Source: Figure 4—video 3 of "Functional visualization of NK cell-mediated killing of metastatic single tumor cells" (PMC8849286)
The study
The authors inject tumor cells into the veins of mice, follow them in the lung by whole-body bioluminescence and by intravital two-photon microscopy of the exposed left lung lobe in anaesthetised, ventilated mice, and ask how natural killer (NK) cells deal with tumor cells lodged in lung capillaries.

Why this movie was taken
It belongs to the experiments that use biosensors to follow the state of tumor cells in living lung. NK-tdTomato mice, whose NK cells express tdTomato (shown in white, label "NK"), received B16F10 melanoma cells expressing the calcium sensor GCaMP6s (B16-GCaMP) intravenously. GCaMP6s intensity is in pseudo-color and reports calcium. A dotted line outlines the melanoma cell to follow. Single panel; vessels are not shown. Images were taken every 30 s; the printed clock runs from 0m00s to 19m30s. Scale bar 20 µm. The time after injection for this clip is not stated.

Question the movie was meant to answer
Does calcium in the outlined melanoma cell change during the recording, and if so, when and in what relation to the positions of NK cells?

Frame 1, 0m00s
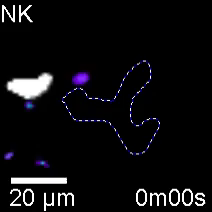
A B16F10 melanoma cell is lodged in the lung, and its calcium is low at the start. Lung capillaries are narrower than a melanoma cell, so an arrested cell is squeezed into their branches. The outlined cell's three-armed shape, about 35 µm across, probably follows such a branch point, although vessels are not shown. Resting cells keep cytosolic calcium near 100 nM by pumping it out or into the ER, and GCaMP6s is dim at that level. The outlined area is dark, which fits resting calcium, though signal below the display threshold would look the same.

One tdTomato-positive NK cell, elongated to about 17 µm as crawling lymphocytes often are, lies several micrometres from the nearest arm, with no visible contact. NK cells patrol lung vessels and test cells through activating and inhibitory receptors. In other work, engaged NK cells release perforin, whose pores admit extracellular calcium into the target, along with granzymes that trigger apoptosis. The sensor can therefore test whether an encounter disturbs the tumor cell, although store release or membrane stress could also raise calcium.

The small signal-positive bodies outside the outline, including one beside the nearest arm, may be tumor fragments or autofluorescent material; this frame cannot tell.

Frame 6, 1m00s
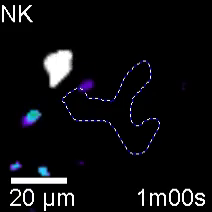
The NK cell is crawling actively, while the outlined melanoma cell still gives no detectable calcium rise. The NK cell's centre moves about 12 µm in one minute, at a similar pace in both 30 s steps, fast but plausible for a patrolling lymphocyte. It bends, comes within roughly 3 µm of the nearest arm at 0m30s, then turns along that side. By 1m00s it has a broad front and a narrow rear, probably an actin-driven leading edge with a myosin-contracted tail behind it.

No contact is visible, so the dark outline does not yet test whether contact with an NK cell would change the tumor cell's calcium. The small bodies outside it shift together by about 4 µm in the second step, suggesting tissue motion, so gaps this small are uncertain; the NK cell moves against that shift, so its migration is real. Their changing brightness could be calcium in tumor fragments or a change of focus. The faint signal now touching the arm's edge is probably the same neighbouring body, not a calcium rise in the arm.

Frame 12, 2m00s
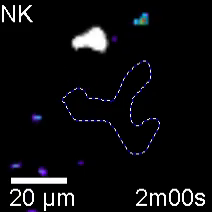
The NK cell is crawling past the outlined melanoma cell without stopping, and the tumor cell's calcium stays undetectable. In 30 s the gap to the nearest arm opens from about 5 to 10 µm. The NK cell then turns to run alongside the upper arm, about 11 µm away, so no encounter has tested the tumor cell yet.

The NK cell moves 8–9 µm per 30 s step, somewhat faster than before. It stretches to about 20 µm, with a bulbous front and thin waist, then shortens to about 13 µm as its rear catches up. This fits actin-driven protrusion followed by myosin-driven contraction, perhaps with squeezing through a capillary.

The small body at the arm's edge fades and disappears, and no signal spreads into the arm, supporting its reading as a separate object. Two signals appear ahead of the NK cell, and the farther one brightens by 2m00s. It could be a tumor fragment with raised calcium or material entering focus; nothing shows that it attracts the NK cell.

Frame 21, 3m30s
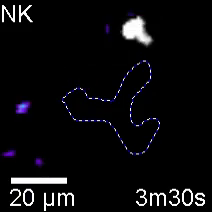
The NK cell crawls on past the tip of the upper arm, and the outlined melanoma cell again shows no detectable calcium rise. The gap to the outline narrows from about 11 to 5 µm by 3m00s and then stays near 5 µm. Neighbouring bodies shift by about 4 µm toward the NK cell's side while the outline stays fixed. If the tumor cell moved with them, the true gap is only 1–2 µm, so a brief touch cannot be excluded.

The NK cell advances 5–7 µm per 30 s, slightly slower than before. At 2m30s a front lobe leads the body through a thin waist, then the cell becomes compact as the rear catches up. This fits squeezing through a constriction, or partly leaving the focal plane. By 3m30s its body has turned away from the arm, but a narrow process points toward it, possibly a probing protrusion or a trailing uropod.

The bright body ahead dims at 2m30s, before the NK cell reaches it, so contact did not cause that drop. Its near disappearance at 3m30s could simply be the NK cell covering it.

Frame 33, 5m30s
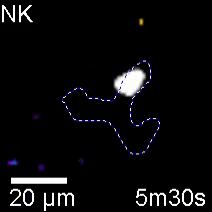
The NK cell has turned back and now reaches the outlined melanoma cell, but the tumor cell's calcium shows no detectable rise. At 4m00s the NK cell is two-lobed, and the lobe facing the arm tapers to within about 3–4 µm of its tip. By 4m30s the whole cell has elongated behind that lobe and touches the tip. The narrow process seen at 3m30s was therefore more likely a new protrusion than a trailing uropod, with actin growth probably shifting to that side.

The NK cell then moves 6–7 µm per 30 s along the arm, becoming more compact by 5m30s. It has not stopped, so this looks more like scanning, with adhesion and receptor sampling, than a fixed synapse. Overlap suggests contact, but a depth gap remains possible, and the NK signal could hide a local calcium change beneath it.

A tiny body near the site the NK cell left becomes intense at 5m30s. Raised calcium in a tumor fragment is possible, but so is autofluorescent material entering focus.

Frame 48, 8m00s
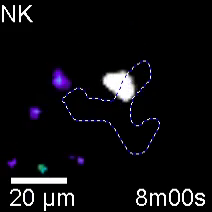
The NK cell has nearly stopped against the upper arm of the outlined melanoma cell, whose calcium still shows no detectable rise. The NK cell's centre now moves only about 1–2 µm per 30 s, down from 6–7 µm, apart from about 3 µm in the last step, two thirds of it shared tissue motion. It rounds to roughly 10 µm while drifting toward the arm's outer edge, and by 8m00s it pushes a lobe back across the arm's base.

The scanning seen at 5m30s has therefore given way to a sustained, probably adhesive encounter. In other work, integrin binding and activating receptors stop NK cells and let them build a synapse, reshaping actin and moving granules toward the target. Neither integrins nor granules are visible here, and a narrow vessel could also slow the cell. About 3.5 minutes of apparent contact without a calcium rise suggests that contact alone is not enough, though the NK cell hides the contact site.

Outside the outline, a body about 7–8 µm long brightens beside another arm, about 12 µm from the NK cell. Visible NK contact does not explain it; calcium in tumor material or a focus change could.

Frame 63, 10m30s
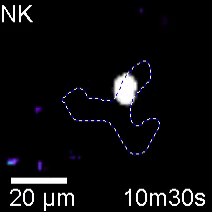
The NK cell stays arrested against the upper arm of the outlined melanoma cell, and the tumor cell's calcium remains undetectable. From 8m30s the NK cell withdraws its lobes and rounds to about 10 µm, ending only 2–3 µm from where it stood at 8m00s. Its shift at 9m30s goes the same way as neighbouring bodies, so it is probably tissue motion rather than renewed crawling. By 10m30s it lengthens slightly along the base of the arm.

Losing its front-to-rear crawling shape fits a stop signal and a stable conjugate, but no synapse is visible. About 6 minutes of apparent contact have now passed without a rise. In other work, receptor signalling and granule transport take minutes before perforin acts, so the NK cell may still be preparing, may be inhibited, or may be hiding a local rise beneath it.

The body noted beside another arm vanishes by 8m30s, and two signals appear there at 9m30s as the tissue shifts, which makes a focus change the likelier explanation.

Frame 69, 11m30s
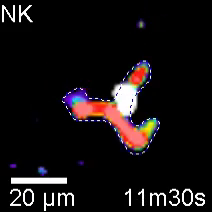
The outlined melanoma cell now has a strong calcium surge, about 7 minutes after the NK cell first appeared to touch it. GCaMP6s goes from undetectable at 11m00s to intense through all three arms at 11m30s, revealing the branched cell. Neighbouring bodies stay visible and shift only 2–3 µm, so a calcium rise explains this better than a focus change, and the earlier darkness was probably resting calcium.

The NK cell sits at the base of the upper arm, having shifted about 5 µm toward the branch point, roughly half of it probably tissue motion. The signal is high beside it and weaker at two far tips, but thin tips also dim a sensor, and 30 s sampling misses where the rise began.

The delay fits synapse formation followed by perforin pores admitting calcium, which could spread this far in tens of seconds, perhaps amplified by ER release. Perforin is not imaged, and receptor-triggered store release or mechanical stress remain possible; persistence will help distinguish a transient from lasting damage.

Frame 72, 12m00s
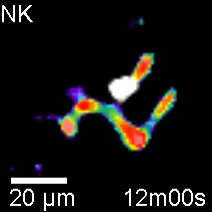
The melanoma cell's calcium is still high 30 s after the surge appeared, but it is now uneven. GCaMP6s remains intense in the upper arm and swollen ends, while the branch region that was near-maximal beside the NK cell falls to intermediate. Pumps or membrane repair could be lowering calcium there, but a thinner or defocused segment would also look dimmer. This pattern does not show where calcium entered.

Signal also appears beyond the former outline: one arm reaches roughly 12 µm farther and a new lobe shows at the opposite end. That is too fast for ordinary actin-driven growth. More likely, calcium has reached parts that were dark before, or a focus shift has revealed them, so the outline probably missed part of the cell.

The NK cell becomes compact, about 11 µm across, and moves about 4 µm away from the branch point, up to half of it tissue motion. It still abuts the upper arm, so it has not clearly detached.

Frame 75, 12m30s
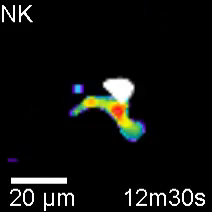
The melanoma cell's calcium stays high a full minute after the surge appeared, but visible GCaMP6s is now concentrated where the NK cell touches it. The NK cell narrows to a point over the branch region, and the strongest signal lies directly beneath. That region was only intermediate at 12m00s, so the earlier dip was not lasting local recovery. Continued or renewed calcium entry at the contact, as through perforin pores, would fit, but a focus change would too.

The upper arm, the far side arm and one swollen end disappear, while the other end dims. Pumps may be clearing calcium away from the contact, but complete loss within 30 s, as small neighbours also vanish, suggests these parts largely left focus; it does not show retraction or fragmentation.

The tumor cell shifts about 3 µm with the tissue while the NK cell barely moves, so their closer apposition may be partly passive. The NK cell remains engaged rather than leaving.

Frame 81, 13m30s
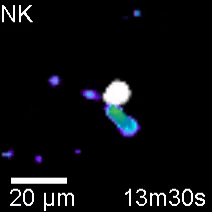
The melanoma cell's calcium is now falling from its peak but has not returned to baseline, while the NK cell stays attached. Most of the drop comes in the first 30 s: GCaMP6s near the contact goes from near-maximal to intermediate, then declines only slightly by 13m30s. Several small neighbours reappear as the cell dims, so a real fall is likelier than simple focus loss.

Calcium pumps and calcium-triggered membrane repair, which in other cells removes perforin pores, could produce this decay. Sensor leaking through a damaged membrane would also dim it, so the fall does not prove recovery. Calcium remains somewhat higher near the NK cell than at the swollen end, compatible with residual entry there, although cell thickness could contribute.

The side arm fades and appears separated by 13m30s, but a dim or hidden bridge could still connect it; fragmentation is not established. The NK cell loses its pointed shape and rounds to about 10 µm, moving only 1–2 µm, so it has not resumed crawling.

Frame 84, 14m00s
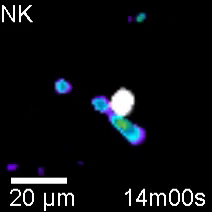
The melanoma cell's calcium pauses in its fall, holding at an intermediate level from 13m30s to 14m00s, still well above its undetectable baseline 2.5 minutes after the surge appeared. GCaMP6s near the NK cell is unchanged or slightly higher than at 13m30s, and the swollen end remains dimmer. Such a pause fits calcium entry roughly balancing pumping, for instance through incompletely repaired perforin pores or store-operated channels, but slow clearance is also possible, and two images cannot show a stable plateau.

A faint bridge now joins the side arm to the branch region, which argues that the separation at 13m30s was a dim or out-of-focus link rather than fragmentation. The side arm also brightens, but so do separate bodies beyond it and beyond the NK cell, while those on the opposite side dim. A change in focus or tissue tilt therefore explains this better than renewed calcium entry.

The NK cell, tumor cell and neighbours shift together by about 2–5 µm, so this is mostly tissue motion. The NK cell stays compact and attached, with no sign of renewed crawling.

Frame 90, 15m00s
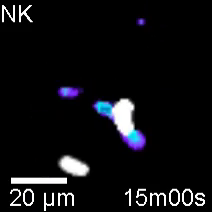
The melanoma cell's calcium is still unsettled, and the NK cell now spreads along it. At 14m30s GCaMP6s rises to an intermediate-high level in the body below the NK cell and in the swollen end, while the side arm hardly changes. By 15m00s the exposed end is dim again. Calcium may be fluctuating as entry and pumping compete, or the focus may be shifting, as a neighbouring body also disappears and returns.

The NK cell elongates from about 11 to 13 µm and covers the former bright region, so calcium there can no longer be judged. Its centre moves about 6 µm in the last step, over half of it shared tissue motion. The rest suggests an actin-driven extension along the target without detachment.

A second NK cell, about 11 µm long, appears some 15 µm from the tumor cell. It may have crawled in, arrived in blood or entered focus; its arrival does not show recruitment.

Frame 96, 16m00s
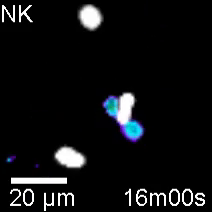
The melanoma cell's calcium edges up in its exposed parts, about 4.5 minutes after the first surge, beside the attached NK cell. In the swollen end, raised GCaMP6s is confined to the NK-facing side at 15m00s, strengthens there by 15m30s and extends across most of the lobe by 16m00s. The side arm brightens slightly too. The level stays below that of 14m30s, so this could be modest renewed entry or release near the contact, but thickening or focus could also account for it.

The side arm's tip lies about 3–4 µm closer to the NK cell, mostly by 15m30s, then the arm looks broader. Only two compact pieces are in view, and the longer arms seen at 12m00s remain out of sight. Arms that are dim or out of focus would give this appearance, so it does not establish contraction, rounding or injury, and the NK cell hides any bridge between the pieces. The body beyond this arm vanishes, so some focus change is likely.

The NK cell narrows to about 5–6 µm but stays engaged, and its 3 µm shift matches the tissue's. The second NK cell makes no clear approach. A third, rounded one appears about 24 µm away by 16m00s; recruitment remains unproven.

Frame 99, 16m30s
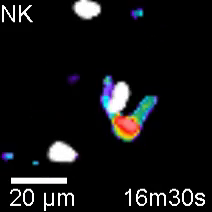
The melanoma cell has a second strong calcium surge, 5 minutes after the first, with the NK cell still engaged. In 30 s GCaMP6s in the swollen lobe climbs from low-intermediate to near-maximal, strongest toward its NK-facing side. Renewed perforin attack by the same NK cell would fit, as would failed membrane repair or ER release; perforin is not imaged. In other work, single cytotoxic T cells often deliver more than one perforin-linked calcium event to a B16F10 cell (PMC8410835). Separate bodies also appear or brighten, so focus contributes, but they gain far less than the lobe.

The cell is still branched: one thin arm now reaches about 10 µm beyond the lobe's edge, and the side arm lies slender along the NK cell, joined to the lobe by a visible bridge. An arm this long is unlikely to grow in 30 s, so it was probably dim or out of focus at 16m00s.

The attached NK cell widens slightly and moves about 4 µm. The small bodies drift only 1–2 µm the same way and the lobe hardly moves, so part of this is probably the NK cell's own movement along the target. The other two NK cells also shift about 3–4 µm without approaching clearly.

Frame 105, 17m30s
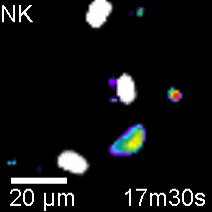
The NK cell comes off the melanoma cell's swollen lobe, whose second calcium surge then begins to fall. At 17m00s the NK cell's body has hardly moved, but it has stretched to about 14 µm and keeps only a narrow, dim tail on the lobe; by 17m30s it is compact again, with a gap of about 7 µm. In that step it moves about 4 µm against its neighbours' drift, while the lobe moves about 5 µm with them. Tissue motion therefore widens the gap but does not explain the NK cell's own movement. Front advance followed by myosin-driven tail release would fit. Two dim remnants of the side arm still lie beside it, so complete detachment from the target is not shown.

GCaMP6s in the lobe stays near-maximal through 17m00s, then drops to intermediate-high as the lobe changes from round to elongated. Calcium pumping, membrane repair or sensor leakage could dim it, as could a new focal section. The thin arm vanishes, and an intense body appears about 8 µm beyond its former tip. This could be a detached fragment or an in-focus piece of a connected arm, so neither fragmentation nor death is established. A second NK cell is now about 8–9 µm from the lobe, moving with the tissue and without visible contact.

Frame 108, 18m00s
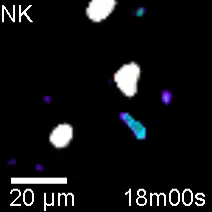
The melanoma cell's second calcium surge keeps falling as the NK cell moves farther from where the lobe lay. GCaMP6s drops from intermediate-high to low-intermediate in 30 s, in line with pumping, membrane repair or sensor leakage. However, the visible tumor piece also changes from a broad lobe to a rod about 13 µm long and 4 µm wide, lying almost at right angles to it. That suggests a different section has come into focus, so neither shrinkage nor recovery is established. The intense body beyond the former arm dims too, which a shared calcium decay or a focus change could explain.

The NK cell advances about 3–4 µm while several small neighbours barely move. Its broad front and narrow rear suggest resumed crawling. Only a trace of the side-arm remnants remains beside it, so detachment looks likelier but is still unproven.

A separate NK cell travels about 10 µm and rounds up, probably by crawling, without closing on the tumor cell.

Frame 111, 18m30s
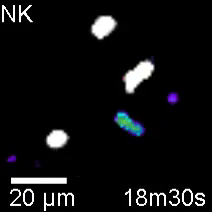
The melanoma cell's calcium stays above baseline and rebounds slightly in the visible piece, even though the NK cell no longer visibly touches it. GCaMP6s along the rod's core climbs from low-intermediate to intermediate, so the steady decay suggested at 18m00s did not continue. Incomplete membrane repair, store release or store-operated entry could sustain calcium without fresh attack, but the rod also looks slightly broader and several small bodies fade or vanish, so a focus change may explain much of the gain. Its outline stays smooth and about 12–13 µm long, with no fragmentation of this piece.

The NK cell lengthens to about 14 µm and narrows, as in its earlier crawling, and its centre moves about 4 µm away. Roughly half could be tissue motion, since a nearby body shifts about 2 µm the same way. The gap to the rod is about 6–7 µm, though a trace of signal still borders the NK cell. Another NK cell moves roughly 6–7 µm toward this one, without reaching the tumor cell.

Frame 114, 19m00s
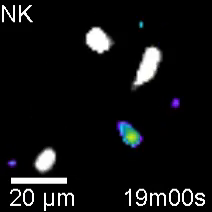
The NK cell is crawling away from the melanoma cell while calcium in the visible tumor piece stays raised, so sustained elevation does not need continued visible contact. The NK cell's centre moves about 5 µm against the 1–2 µm drift of small neighbours, so this is active migration. Its broad front and tapered, faint tail fit actin-driven protrusion with myosin retracting the uropod. The gap widens from about 7 to 12–13 µm, and the trace at its rear side is gone, making detachment likelier, though hidden parts of the branched tumor cell could still touch it.

GCaMP6s averaged over the piece is unchanged, but its peak is slightly higher and now lies at the end facing away from the NK cell. That does not point to fresh attack by this NK cell; store release or residual membrane leak could sustain calcium. The piece also shortens to about 10–11 µm and thickens at that end, so rounding, thickness or a new focal section may explain the shifted peak, and death is not established.

The other NK cells do not close on it; one moves clearly farther away.

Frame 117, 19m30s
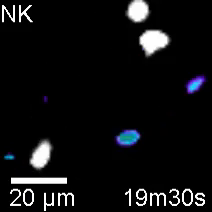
The NK cell crawls rapidly away from the melanoma cell, whose calcium falls again but stays above baseline. The NK cell's rear advances about 12 µm and its front about 6 µm, so it shortens from roughly 17 to 11 µm. This fits myosin-driven rear contraction, and shared tissue motion of only 2–3 µm cannot explain it. The gap to the visible tumor piece widens to about 27 µm. Another NK cell, if it is the same one as at 19m00s, has moved about 18 µm and now lies beside the departing cell. NK cells can make such jumps in lung capillaries, but a newly arrived cell is also possible.

GCaMP6s in the tumor piece drops from intermediate-high to intermediate and loses its one-sided peak, so the higher peak at 19m00s was brief or a focus effect. Pumping or sensor leakage could lower it, but the piece is also smaller, about 8–9 µm, and differently oriented, so another section may be in view.

Over the movie, both strong surges occurred while the NK cell was attached, the first about 7 minutes after apparent contact, and some elevation outlasted its departure. That fits NK-inflicted membrane damage; neither perforin nor death is shown.

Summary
NK cells patrol lung vessels, test cells through surface receptors and, in other work, kill by releasing perforin and granzymes; perforin pores let calcium into the target. Here one NK cell crawled past a lodged, branched melanoma cell whose GCaMP6s was undetectable (0m00s to about 3m30s), turned back, and first appeared to touch an arm at 4m30s. It scanned along that arm, then nearly stopped from about 6m00s and rounded up, as in a stable conjugate. Tumor calcium stayed undetectable until 11m00s, then surged through all visible arms at 11m30s. It fell to an intermediate level by 13m30s, fluctuated, and surged again at 16m30s with the NK cell still attached. The NK cell came off the lobe between 17m00s and 17m30s and was crawling again by 18m00s. In the visible tumor piece, calcium fell, rebounded briefly and remained above baseline at 19m30s. Perforin-driven entry, countered by pumping and membrane repair, is the likeliest explanation but was not imaged. Death was not shown.

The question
Yes, calcium changes. It is undetectable from 0m00s to 11m00s, strongly raised at 11m30s, lower by 13m30s, near-maximal again at 16m30s to 17m00s, and still raised at 19m30s. Both surges occur while an NK cell abuts the tumor cell, the first about 7 minutes after apparent contact. The outline fits the cell at 11m30s and does not follow tissue motion of 3–4 µm, so first contact could be 1 to 1.5 minutes earlier than 4m30s. The NK cell's earlier close passes, within a few micrometres, gave no detectable rise. The movie answers when calcium changes and where the NK cell is clearly for the first surge, but only partly for later fluctuations, where focus changes interfere. It does not prove causation: it follows one target, contact is inferred from overlap, and the NK cell hides the contact site. However, B16 cells in liver without killer cells showed only spontaneous calcium rises shorter than 30 s, whereas T-cell contact could give longer ones (PMC7681101). Visible elevation here lasts 8 minutes, which favours attack over a spontaneous transient.

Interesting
First, the NK cell arrests minutes before the first surge, so visible target calcium is unlikely to be its stop signal. The delay may reflect synapse building and granule transport; cytotoxic T cells took about 16 minutes to a first perforin event in B16F10 cells (PMC8410835), while in this study's culture movie an NK cell triggers a spike within about 2 minutes of touching. I am fairly sure of the order, less of the contact time. Volumetric imaging with labelled NK granules, and perforin-deficient NK cells, would test this.

Second, one engagement contains two surges 5 minutes apart. They could be repeated perforin hits that add damage, or failed repair or store release after one hit. Repeated perforin events within one contact are known from T cells on B16F10 cells, but each typically lasts about 30 s (PMC8410835), so the calcium that stays raised between surges here suggests slower repair, further unseen hits or store release. I am moderately sure the second surge is real, since separate bodies brightened far less. A calcium-insensitive reference protein in the tumor cell and a degranulation reporter would separate these.

Third, the NK cell leaves while tumor calcium is still raised, so leaving does not require calcium to normalise. It may be free to attack again. I am fairly sure about departure, unsure about the target's fate. Intact shape does not mean survival: in this study's caspase-3 movie the tumor cell stays branched for more than half an hour after caspase-3 switches on, and in liver caspase-3 followed prolonged calcium by about 40 minutes (PMC7681101). Longer tracking with caspase and membrane-integrity reporters would show whether the target dies and whether the NK cell kills serially.

